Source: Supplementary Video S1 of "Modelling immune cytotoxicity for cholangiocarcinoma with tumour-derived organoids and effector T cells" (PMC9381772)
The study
The authors grow cholangiocarcinoma (bile duct cancer) organoids from patients' tumours together with human blood immune cells, and test how the two affect each other.

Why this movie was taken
It films organoid line CCA2 in co-culture with purified CD3+ T cells from an HLA-mismatched healthy donor, pre-activated with anti-CD3/CD28 beads, in medium with 10% basement membrane extract. Companion videos show each culture alone. Single panel, confocal time-lapse, ×10 air objective, fluorescence over a grey transmitted-light image. Red: CellTrace Far Red, pre-loaded into T cells. Blue: Hoechst 33342 (DNA), pre-loaded into organoids but also present in the medium. Green: caspase 3/7 probe, a reporter of apoptosis that can also light up in activated T cells. The paper describes imaging every 6 h for 180 h; about 31 distinct frames fit this, but no clock or scale bar is visible in the supplied frames, so the movie's exact time range is unsure.

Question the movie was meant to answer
Does caspase 3/7 signal in the organoids change over time with T cells present, and where does it appear?

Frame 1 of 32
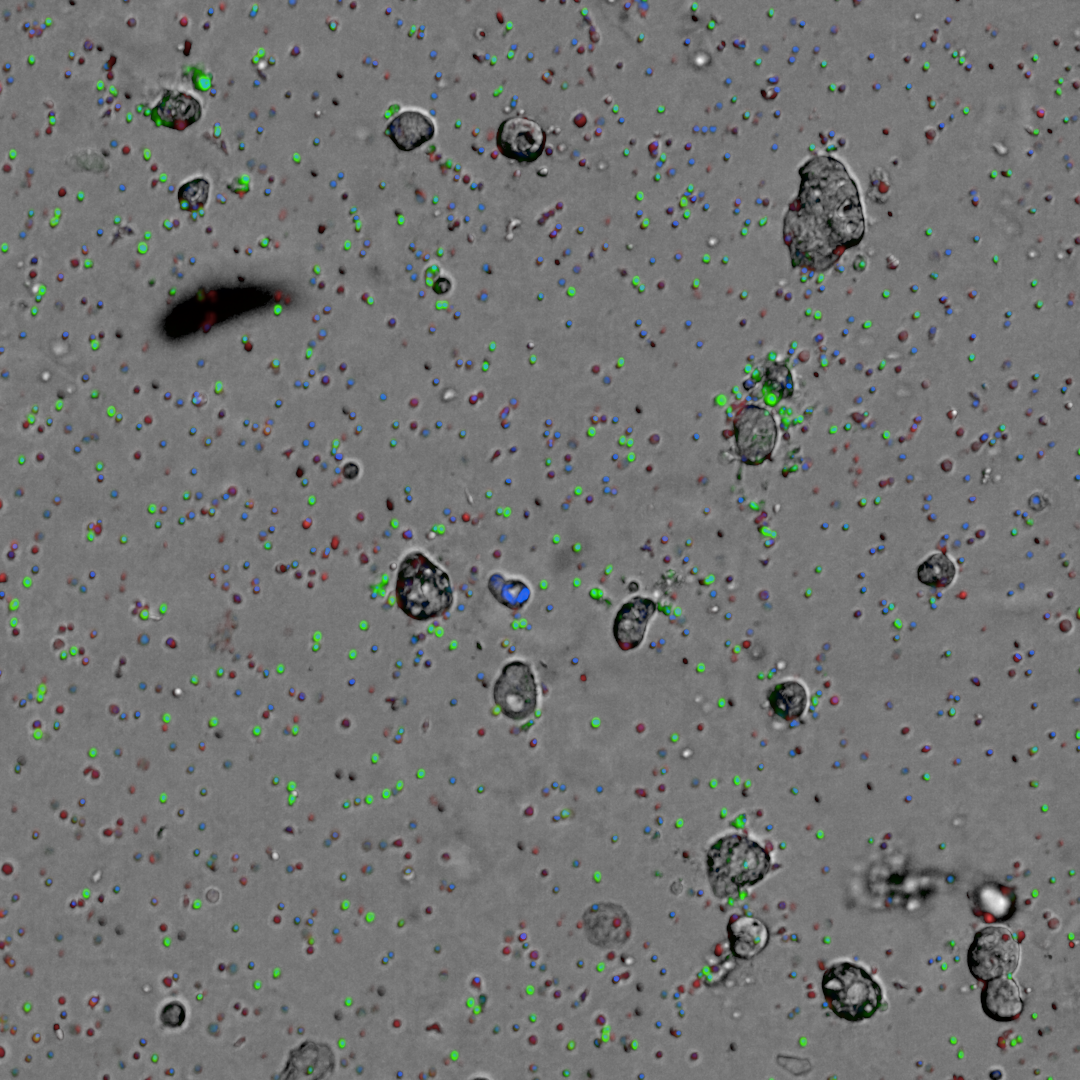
Tumour bile-duct epithelial cells here live as organoids, small balls or cysts held together by cell-cell junctions, among T cells from an unrelated donor. Bead stimulation through CD3 and CD28 has activated these T cells, and because the donor is HLA-mismatched, some may recognise the tumour cells' foreign HLA. In other systems, such T cells crawl to a target, form a synapse and deliver perforin and granzymes, or engage death receptors such as Fas; both routes activate caspases 3 and 7. The sparse matrix should let T cells reach the organoids, so the experiment asks whether caspase activity then rises in the epithelium.

The culture is probably already about a day old: in the companion film of T cells alone, nearly all cells start CellTrace-bright and caspase-negative, and a mix like this one appears at about 24 h. T cells are mostly scattered singly, with small groups already touching some organoids. Most organoids have smooth, intact borders and little caspase signal inside. The caspase probe instead marks many small, single, T-cell-sized bodies, often together with Hoechst, and clusters at a few organoid edges. These are probably T cells that are dying or activated; the probe cannot separate the two. Hoechst is already weak in most organoids, as it is by this age in organoids filmed alone, so it no longer identifies tumour cells reliably. The exception is a small Hoechst-bright cyst of a few cells around a lumen.

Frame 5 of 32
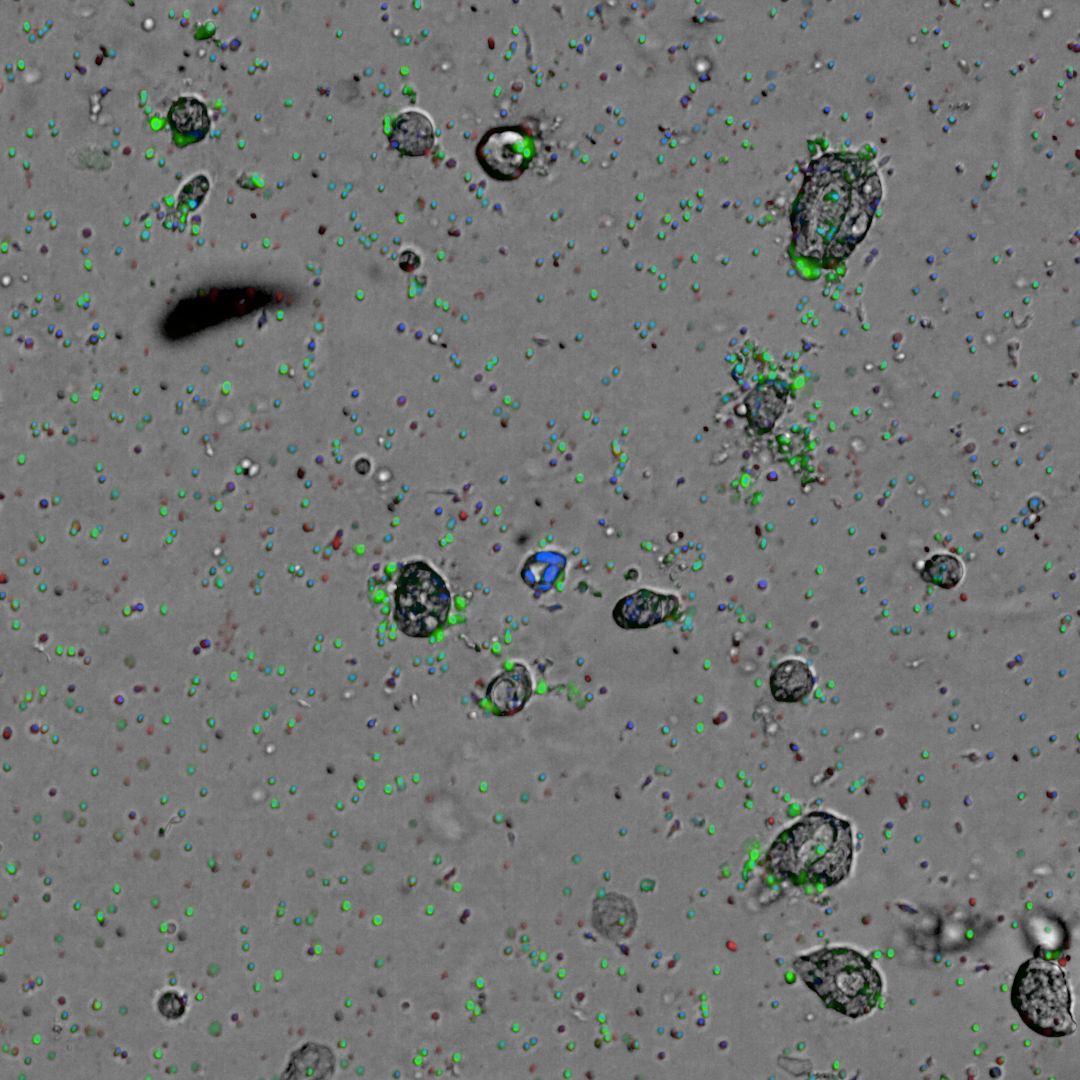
The organoids are still active, cohesive epithelia, while caspase-positive cells gather on their surfaces. In the lower part of the field, two neighbouring pairs fuse: one is a single body by the next frame, the other touches, merges and rounds up over about two frames. Cadherin adhesion and cortical actomyosin tension probably drive this, so these organoids have not been disabled.

Caspase signal now forms brighter patches along several rims, notably one pole of the largest organoid and around the merged one, while most of the epithelium stays dim. The rim patches could be attached T cells, activated or dying, or tumour cells being killed at the contact; a few spots inside outlines may be overlying cells. The strongest candidate for damage is the central-right pair, now one smaller body amid caspase-positive cells and fragments, though fusion and compaction could contribute.

Among free cells, CellTrace is less prominent and caspase with Hoechst more common, suggesting T-cell death, activation or dye uptake; division may also dilute CellTrace.

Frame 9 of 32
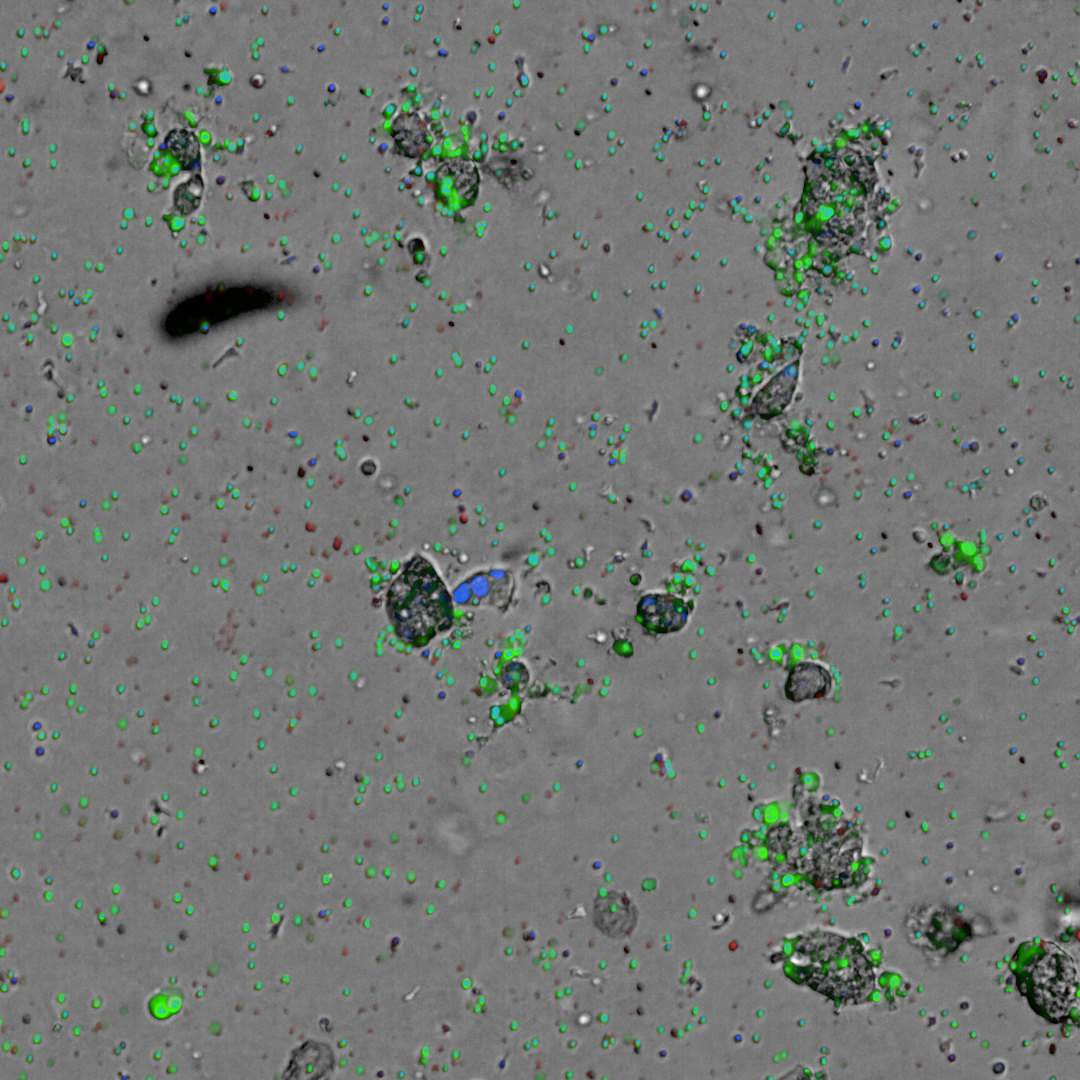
Organoid integrity is now failing, unevenly, and some caspase activity is clearly epithelial. The merged organoid in the lower part of the field first spreads an angular edge, then loses its lumen and smooth border by frame 8, leaving a ragged mass with swollen, caspase-positive bodies at its rim. Junctional failure and T-cell entry probably both contribute. The largest organoid also becomes ragged as caspase-positive cells crowd over it. One small organoid at the right has a caspase-positive cell cluster on one edge at frame 7, breaks into pieces by frame 8, and most of those pieces become caspase-bright only by frame 9, so break-up and apoptosis closely follow contact.

A tiny unit of two or three cells at lower left gives the cleanest sequence. A small body carrying Hoechst and CellTrace, probably a T cell, presses on its edge at frame 5; by frame 6 that body is gone and the whole unit is caspase-bright. A brief hit is therefore enough to explain it, although spontaneous death is possible. A central organoid and the one below the Hoechst-bright body each shed a caspase-positive portion by frame 7, resembling apoptotic extrusion; the first stays compact, while the second shrinks.

The central-right remnant remains cohesive. The Hoechst-bright cyst elongates and shifts to touch its neighbour without caspase signal inside, so it is probably alive.

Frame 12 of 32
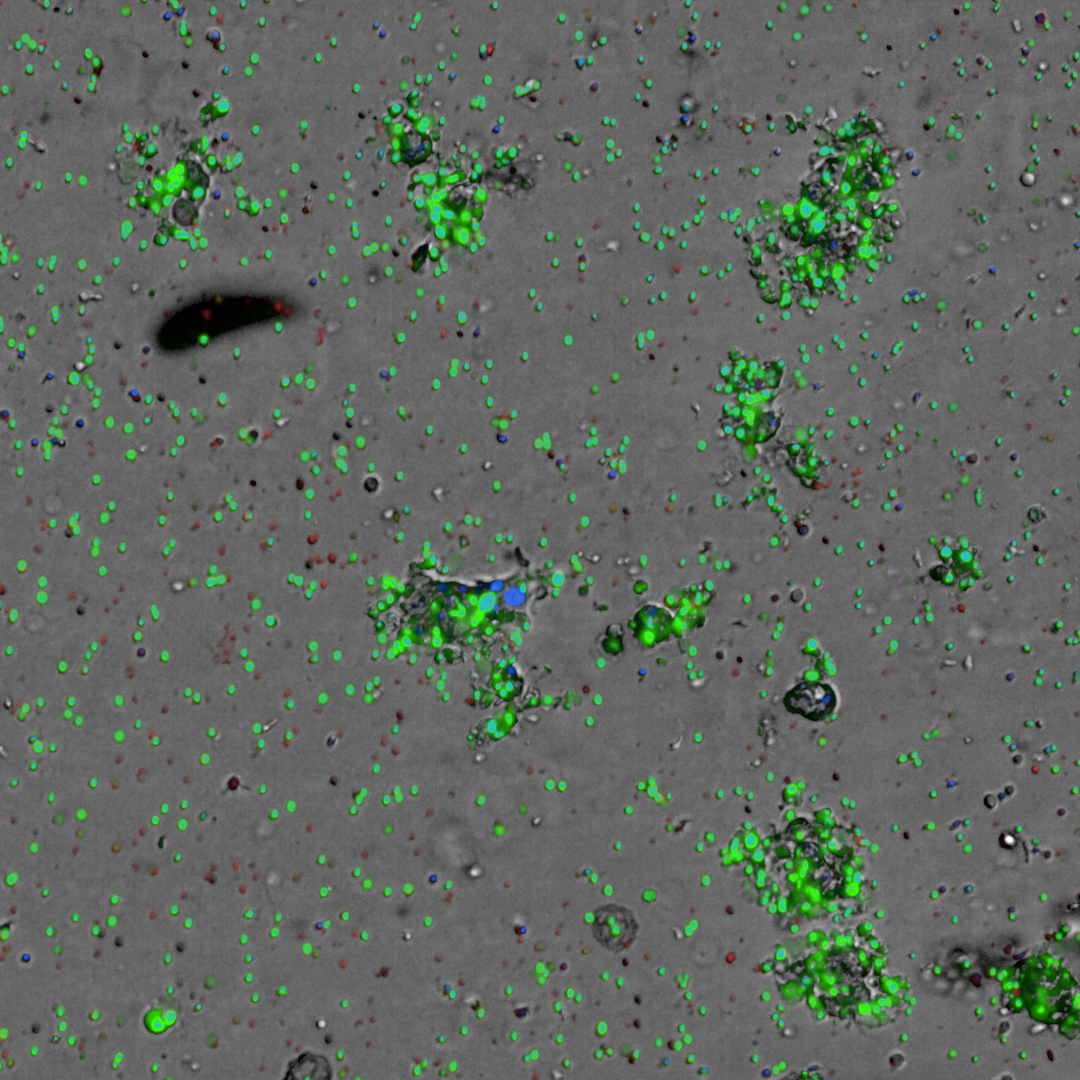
Attack on the organoids is spreading from their surfaces into the epithelium, and cohesion fails where caspase-positive cells are densest. The central-left organoid, already touching its Hoechst-bright neighbour, becomes joined to it by frame 10. A large caspase-positive, Hoechst-bright body appears at their junction by frame 11, and by frame 12 the joined mass is ragged and speckled, with only its upper edge still taut. At least part of that neighbour, probably alive at frame 9, now seems to be dying.

The central-right remnant rounds up before caspase signal covers it, and the compact central organoid lights up beside its attached cluster. This rim-first order fits accumulating contact-dependent hits, perhaps with T-cell cytokines such as IFN-γ and TNF sensitising the epithelium, though overlying T cells still contribute signal. One sparsely covered small organoid on the right keeps its outline. A round body at lower centre also looks unchanged, but it is flat, granular and without Hoechst, so it may not be living epithelium.

The abrupt brightening of free cells at frame 12 is largely a display change: the companion films of each culture alone darken and brighten at the same time point. The lost borders are firmer evidence.

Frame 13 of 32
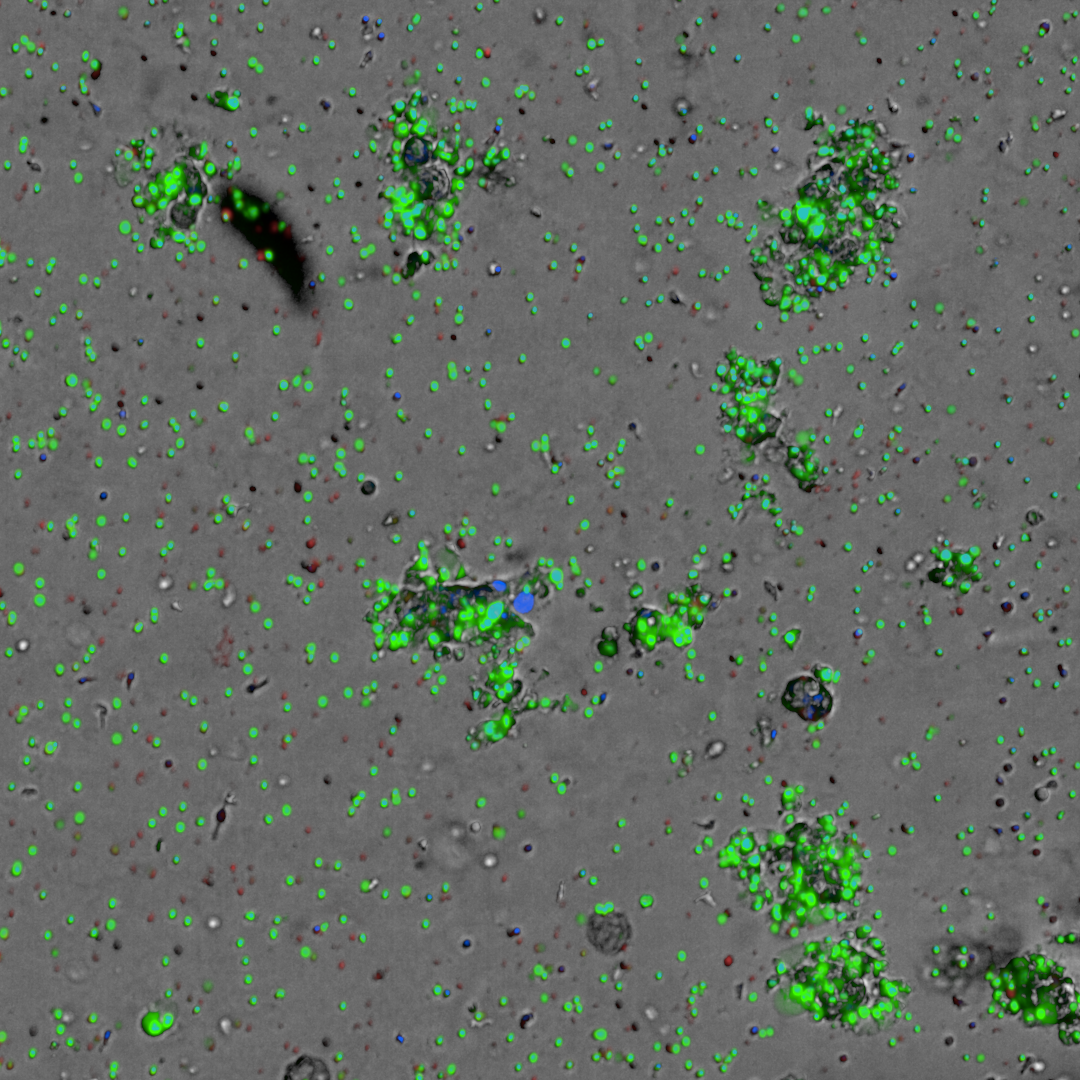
The co-culture is mainly consolidating damage already begun, with new loss at the lower-right organoid, whose caspase-positive body was still rounded and now breaks into a lumpy mass. The compact central organoid also looks less smooth and carries more bright bodies, so its cohesion is probably failing. The large ragged masses change little.

The sparsely covered organoid on the right still holds out: it rounds up as its attached chain of caspase-positive cells breaks away, so its cortex can still contract. The flat lower-centre body loses the spots inside its outline while caspase-positive cells sit at its upper edge; those spots were probably overlying cells, not epithelial death.

About three-quarters of the caspase-positive free cells stay within a cell diameter of their place over the interval, whereas roughly a quarter of the caspase-negative bodies, including elongated forms, are in new positions. This favours death over activation for many of the former, leaving a motile, probably living T-cell pool to continue the attack.

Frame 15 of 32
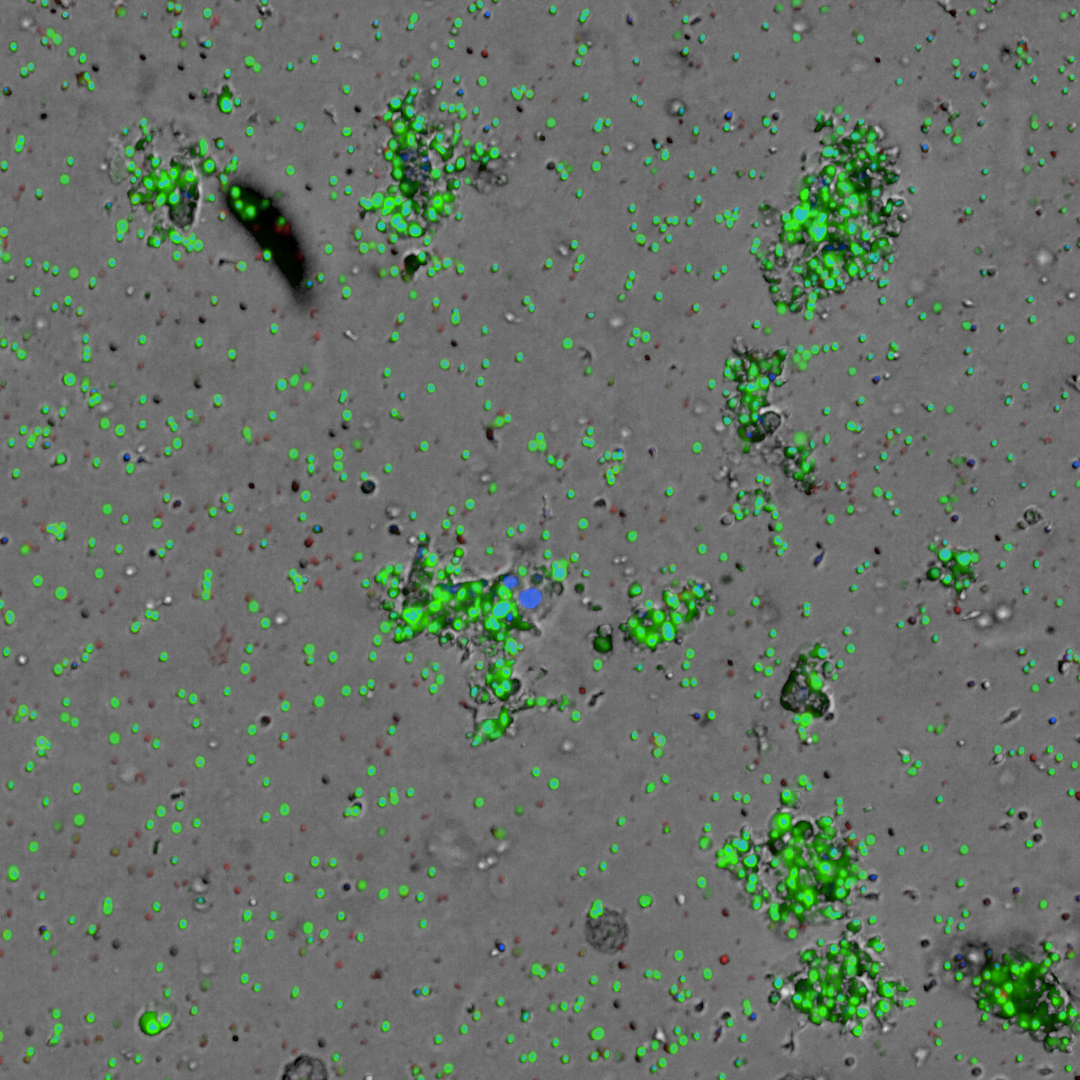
The T cells' attack now reaches the last clear holdout, the small organoid on the right. It is still nearly round when a bright caspase-positive body appears at its lower pole and more gather above it at frame 14. By frame 15 it is angular, with dim caspase signal over much of it. Contact before deformation again fits killing that starts at the surface, and its earlier rounding gave only a brief reprieve. T cells pulling on it or lying over it could add to both changes.

In the lower-right mass, caspase signal becomes more diffuse and widespread, suggesting epithelial death beyond the attached cells. The upper-centre organoid loses its last smooth, rounded, caspase-poor units and becomes granular, so surviving pockets inside damaged organoids are probably failing too.

The flat lower-centre body stays round and dim despite caspase-positive cells at its edge. Its granular texture hardly changes while live organoids around it reshape, so it is more likely inert or non-viable than resistant to T cells. A smooth, rounded unit persists on the central-right remnant.

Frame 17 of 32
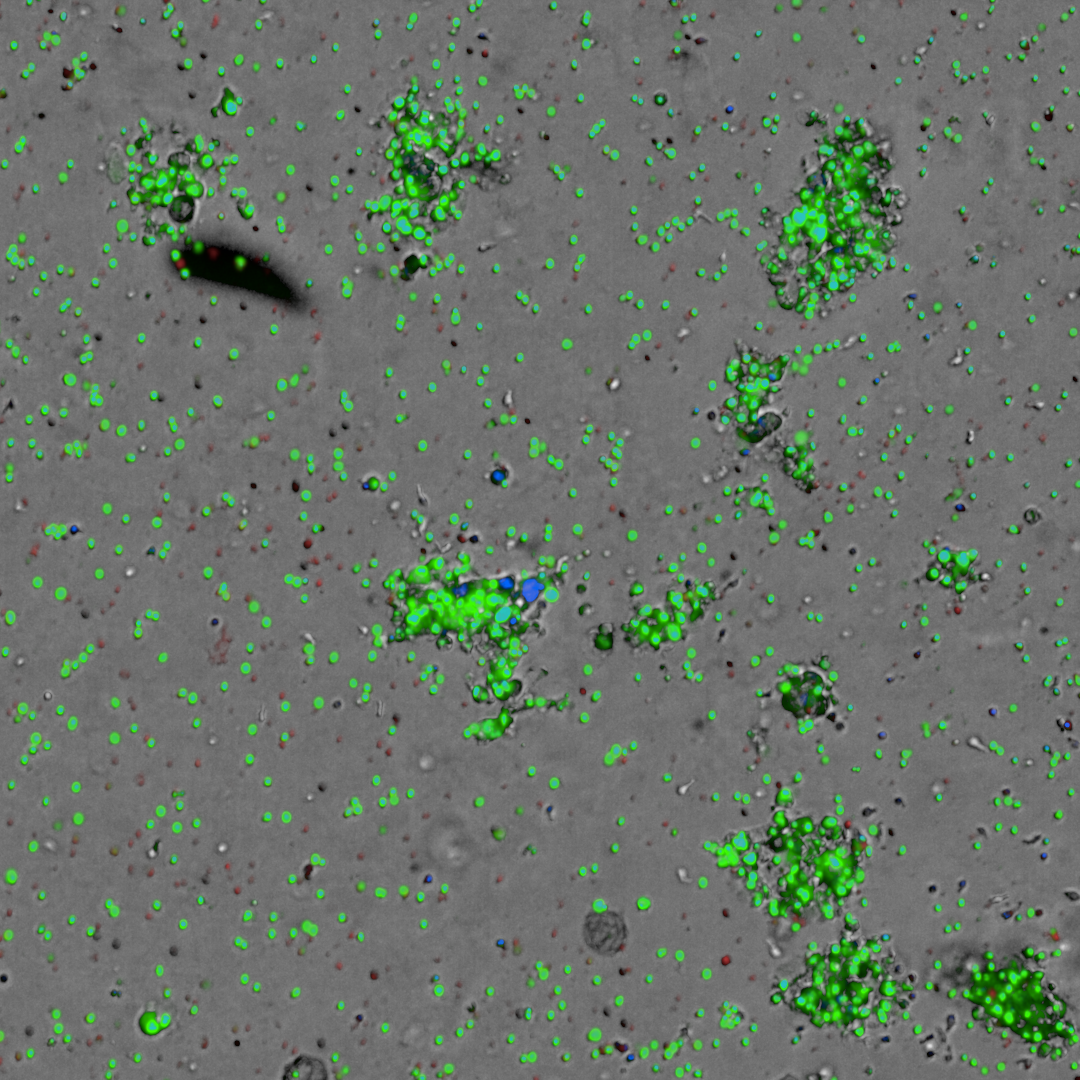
Damage is still deepening in the large masses, but small epithelial units keep enough cortical tension to round up. The small right organoid, angular at frame 15, re-compacts by frame 17 into a rounded, lobed body ringed by caspase-positive cells. Its angular shape was therefore not final collapse; T cells pulling or lying over it may have added to it. Dim caspase signal persists inside, so it is probably injured rather than spared. At the upper left, an elongated, caspase-poor piece also rounds into a smooth unit, so not every surviving pocket is failing.

The central-left mass instead loses its upright projection and compacts, with brighter, more continuous caspase signal. Its large Hoechst-bright body stays caspase-poor, so death there remains patchy. Diffuse signal also appears in the upper part of the largest organoid, suggesting epithelial death beyond attached cells.

The flat lower-centre body is unchanged, as expected if it is inert.

